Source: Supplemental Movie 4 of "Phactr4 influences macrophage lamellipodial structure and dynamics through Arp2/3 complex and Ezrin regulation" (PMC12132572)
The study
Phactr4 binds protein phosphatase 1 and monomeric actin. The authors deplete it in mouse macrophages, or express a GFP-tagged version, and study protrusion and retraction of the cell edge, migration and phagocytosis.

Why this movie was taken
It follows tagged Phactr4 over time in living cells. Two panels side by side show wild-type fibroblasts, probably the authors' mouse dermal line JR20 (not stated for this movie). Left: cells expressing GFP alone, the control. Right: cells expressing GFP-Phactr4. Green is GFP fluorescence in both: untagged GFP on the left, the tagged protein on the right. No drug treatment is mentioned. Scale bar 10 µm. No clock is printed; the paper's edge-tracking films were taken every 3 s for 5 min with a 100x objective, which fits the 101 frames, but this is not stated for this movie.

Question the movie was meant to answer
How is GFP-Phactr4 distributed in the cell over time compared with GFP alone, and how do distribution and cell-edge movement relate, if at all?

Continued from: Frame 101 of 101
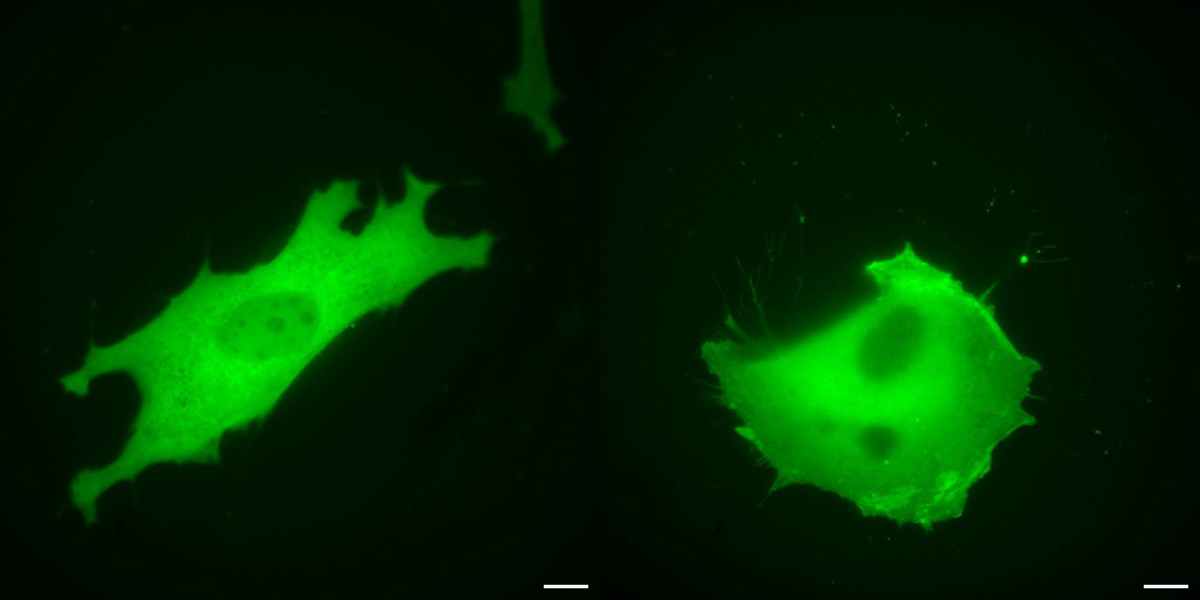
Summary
A fibroblast's edge advances when actin assembly pushes flat membrane outward. It folds or withdraws when adhesion fails and rearward flow or contraction prevails. Times assume the unconfirmed 3 s interval.

The GFP-Phactr4 cell does this mainly beside its nucleus. A compact ruffle opens into a thin sheet by frame 18 (about 50 s), then crumples and folds back through frame 57 (170 s), although its side advances along a long fibre until about frame 44. A curled lobe emerges by frame 70 and flattens by frame 83 (245 s). The sheet then widens sideways and its tips sharpen by frame 96; it changes little by frame 101 (300 s). The neighbouring flank retracts and gains a labelled line from frame 70. The arm across the concave edge withdraws into dim spikes. The far corner ruffles throughout; beside it a small sheet advances about 3 µm by frame 18-21 and then folds, and the corner itself withdraws by 4-5 µm. The cell loses about 8% of its area after frame 18.

The fusion generally brightens with folding and dims as membrane flattens. The control cell keeps its shape, and its GFP stays diffuse in cytoplasm and nucleus.

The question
The movie answers this partly. GFP-Phactr4 is distributed differently from GFP: it is largely kept out of the nucleus and repeatedly concentrates in ruffles and curled margins, beyond its bright cell centre (all frames shown).

Its signal does not simply follow the direction of movement. Sheet margins at two sites are dim as they spread and brighten as they fold back (beside the nucleus, frames 18-57; beside the far corner, frames 8-31, where edge signal about doubles as advance turns to slow withdrawal). The lobe advances with a bright margin (frame 70), whereas the other arm withdraws while dim (frames 31-57). Folding is the best match. A second GFP-Phactr4 cell, the vehicle control in Supplemental Movie 6, also has a dark nucleus and bright folded margins.

Recruitment remains unproven because folds are thick and the one main control cell barely ruffles. Membrane binding through the N-terminus, shown for this protein family in other work [PMC4236165], is a possible route alongside actin. The movie cannot show whether Phactr4 causes edge movement.

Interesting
1. The sheet beside the nucleus spreads, folds back and spreads again within about 5 min. This could reflect cycles of actin assembly and adhesion failure. I am confident of the sequence, but not that it is periodic. Longer kymographs with actin and paxillin markers, with and without Phactr4, would test it.

2. The cell margin advances along the long fibre, thickens its base (frames 41-60), then withdraws while the outer fibre fades and its bead shifts roughly 1-2 µm away (frames 46-86). A labelled process later grows about 4 µm back along the fibre (frames 85-96) as the bead returns about 0.5 µm. The fibre may slacken and tighten, or serve as a track for regrowth; bead and branches could also be a migrasome-like remnant. The growth is clear, but confidence in tension is low. Laser-cutting the fibre and labelling tetraspanin-4 and actin would test these ideas.

3. The nucleus excludes most GFP-Phactr4 throughout. The fusion's size, cytoplasmic or membrane binding, or active export could explain this. Exclusion is clear in this cell, but its cause is unknown. Export inhibition, serum or actin-drug treatment, and RPEL mutants would distinguish causes.

